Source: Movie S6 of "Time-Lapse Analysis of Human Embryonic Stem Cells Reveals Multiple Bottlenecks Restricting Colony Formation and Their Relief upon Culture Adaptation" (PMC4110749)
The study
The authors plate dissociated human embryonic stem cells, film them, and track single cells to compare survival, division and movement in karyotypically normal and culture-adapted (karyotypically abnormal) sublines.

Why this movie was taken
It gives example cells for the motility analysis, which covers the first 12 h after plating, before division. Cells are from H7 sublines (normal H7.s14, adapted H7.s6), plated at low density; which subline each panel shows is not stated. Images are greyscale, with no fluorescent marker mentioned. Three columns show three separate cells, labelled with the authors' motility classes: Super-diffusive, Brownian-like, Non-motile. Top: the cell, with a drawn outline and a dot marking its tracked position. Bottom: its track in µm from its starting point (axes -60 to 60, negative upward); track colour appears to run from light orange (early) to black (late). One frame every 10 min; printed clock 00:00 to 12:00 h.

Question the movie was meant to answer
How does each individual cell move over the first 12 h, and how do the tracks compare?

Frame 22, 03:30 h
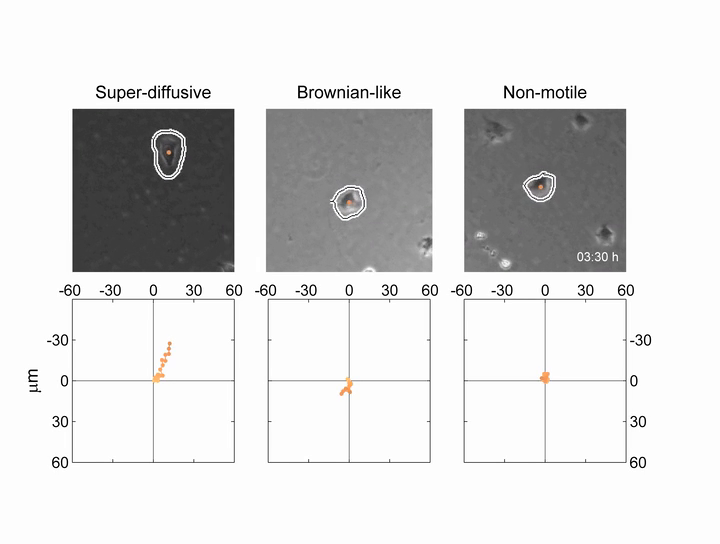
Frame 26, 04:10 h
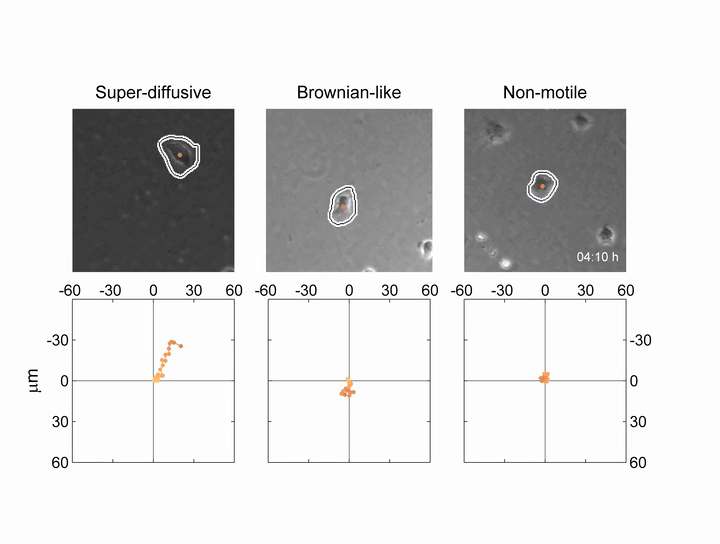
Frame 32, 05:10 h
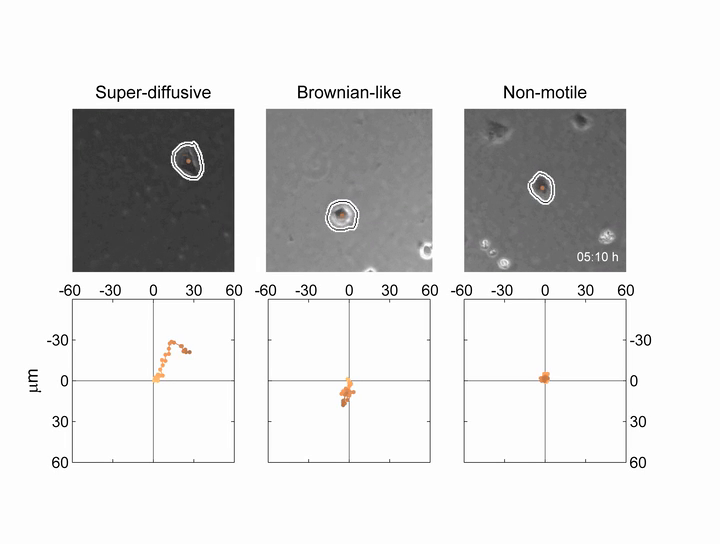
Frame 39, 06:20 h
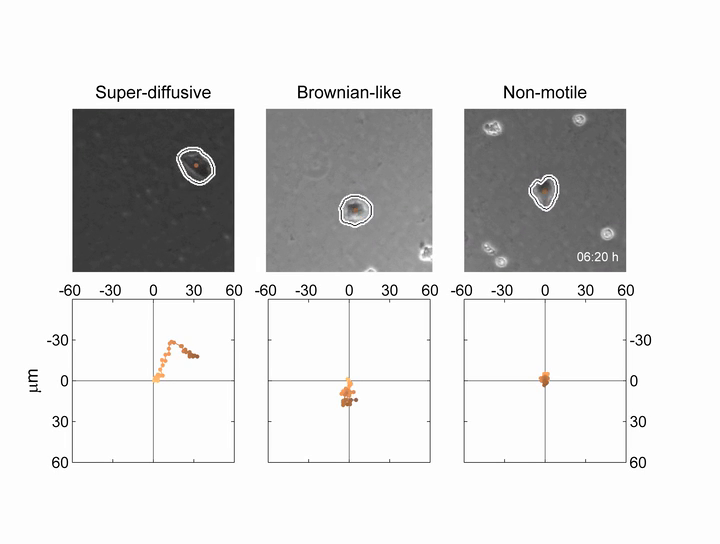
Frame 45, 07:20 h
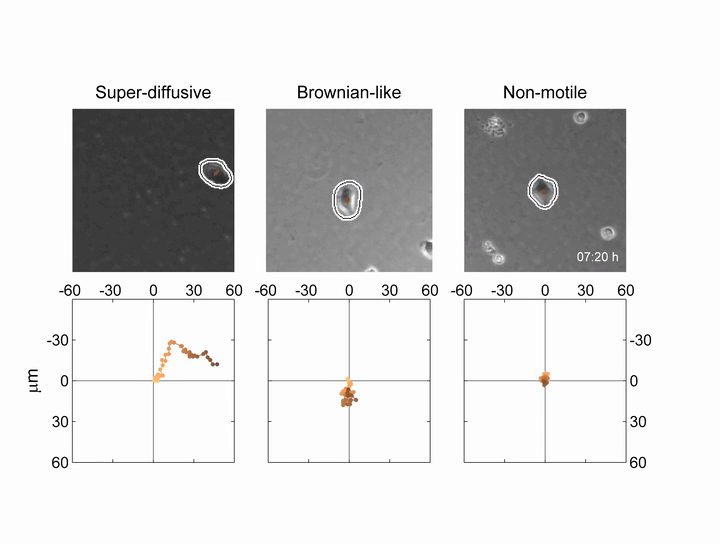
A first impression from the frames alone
The Brownian-like cell loses its direction of travel but keeps returning to one body axis. Seen: in many sampled frames across about 9 h (17, 21, 25, 48, 50, 56, 58, 64, 66; corners at the same end in 46, 62 and 70) the cell stretches or points along roughly the same diagonal, even after rounding (05:10, 06:20) or forming other shapes (frames 33, 40, 42). Its late track also runs roughly along that diagonal. The notes record axis swings and one held axis (10:20 to 11:00), but not this recurrence. Inference: the cell may have axial (two-ended) memory without front-rear memory, so both ends stay competent to protrude and the winner alternates. The memory could sit in long-lived adhesions, in the cytoskeleton, or in an oriented substrate. In that case 'Brownian-like' would mean shuttling along an axis rather than choosing random directions.

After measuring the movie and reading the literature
Wandering stem cell favours one stretching direction
One human embryonic stem cell filmed for 12 hours kept stretching along roughly the same diagonal, but no strong back-and-forth travel along that diagonal was found, and what sets the direction is unknown.

The claimed shuttling was tested and came out negative, and the cause of the axis could not be tested.

The Brownian-like cell does favour one body orientation. I fitted an ellipse to its outline in every frame. The long axis averages about 45 degrees (lower left to upper right), axial concentration 0.48, against p 0.0015 or less from isotropic surrogates with the same short-term correlation. The halves of the film agree (44 and 48 degrees), and the most elongated frames agree best. The first reader's nine frames span 34 to 70 degrees, a loose diagonal. The super-diffusive cell also has a preferred axis and the non-motile cell does not: two of three cells, so it is not special to Brownian-like motion.

The proposed meaning fails. Steps do not lie along the axis: alignment is about zero with the current axis and 0.04 with a fixed 45-degree one. The test would usually have found along-axis motion of 2 to 3 um per step, comparable to the cell's own steps, but would miss 1 um, so faint shuttling remains possible. There is a weak hint at 50 minutes. Reversals are frequent, but the non-motile cell reverses as often, as expected if shape changes jiggle the contour's centre of mass. The late track runs near 15 degrees.

The reader was right that axis correlation outlasts step correlation. But departures from the mean axis are forgotten within about 20 minutes, so this is a constant bias with fast changes rather than gradual memory. The cell, the matrix or the imaging could set it. Relief shading is nearly perpendicular to the axis here, but the other two panels do not follow that rule. No oriented background was detected.

In the high-density movie three of six cells hold an axis beyond chance and three do not. I first took the agreement among the six axes as a field-wide cue; with only the three significant cells, or with two more tracks added, it is no longer significant. Two of these cells do step along their axis (0.34), which speaks against any general claim that axis and travel are uncoupled. I therefore limit that statement to the one cell.

The source passages, figures and tables I read classify cells by msd only. Isolated hESCs moving back and forth along their elongation for about 50 minutes is already published (PMC7391994). What remains is one cell's 12-hour orientation bias, real in its drawn outline, of unknown cause. Many isolated cells per field, raw images and a rotated dish would settle it.

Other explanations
1. Cell-intrinsic axis (long-lived adhesions or cytoskeleton), 0.35. For: the axis recurs after near-round shapes; axes differ between the three panels. Against: deviations are not remembered past 20 min. Untested: no marker.
2. Optical relief biasing the contour, about 0.2 (part of fixed frame 0.45). For: bright side fixed at -56 deg (R 0.96), so the perpendicular, 34 deg, lies at the edge of the preferred-axis interval. Against: the non-motile panel has equally fixed relief (R 0.96, -76 deg) but an axis near 86 deg, and the super-diffusive axis is not perpendicular to its relief; frames 49-50 are visibly elongated in the body.
3. Chance or selection, 0.15. Against: surrogates p 0.0015 or less. For: cell and diagonal were chosen after viewing, and the non-motile cell and 3 of 6 mmc8 cells show nothing beyond the null.
4. Bidirectional shuttling, about 0.1. For: 25 of 71 turns exceed 135 deg; a 50-min hint; published hESC behaviour; and two mmc8 cells do step along their constant axis (cell 2, cos2 0.335, reversing steps, AR only 1.09; cell 25, 0.342, 21 steps). The shift null (0.335 for both) cannot judge these because their axis hardly changes. Against in this cell: alignment nil even to a fixed axis (0.04), and the non-motile cell reverses as often (29 of 71), so centroid jitter suffices for reversals.

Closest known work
NEAREST: PMC7391994 (opened at passages), a review of the authors' hESC study (its ref 41; original not opened). Isolated hESCs tend to move backwards and forwards along a preferred local direction, correlated over about 50 min and aligned with cell elongation. Same: hESC, body axis, back-and-forth idea. Differs: it reports travel along the axis; here a stationary 12-h axis bias is seen without detectable 10-min steps along it. Left as new: only that single-cell bias.
PMC5428844 (opened at passages): single hESCs as an isotropic diffusive walk for at least 7 h; searches for elongation and axis terms found nothing on them.
PMC2581918 (opened at passages): Dictyostelium shape autocorrelation, with a pattern of stable elongation axis. Differs: organism, minutes instead of hours.
PMC8963884 (abstract only): Nucleus-Golgi axis aligns with migration in RPE1 cells. Differs: polar and coupled to travel.

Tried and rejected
Drift, oriented background and frozen frames as causes. Isotropic autocorrelated null, rejected for this cell. Shuttling at 10-50 min lags, with an injection control. A field-wide shared axis in mmc8 as decisive evidence: withdrawn, since it weakens to p 0.08-0.13 with other inclusion rules. Automatic mmc8 segmentation: one attempt gave no output and two gave a single long track each; a seeded version gave six cells with gaps. A contour-free shape measurement is not possible with burned-in outlines; interior texture (35 deg, R 0.33) agrees but is affected by relief.

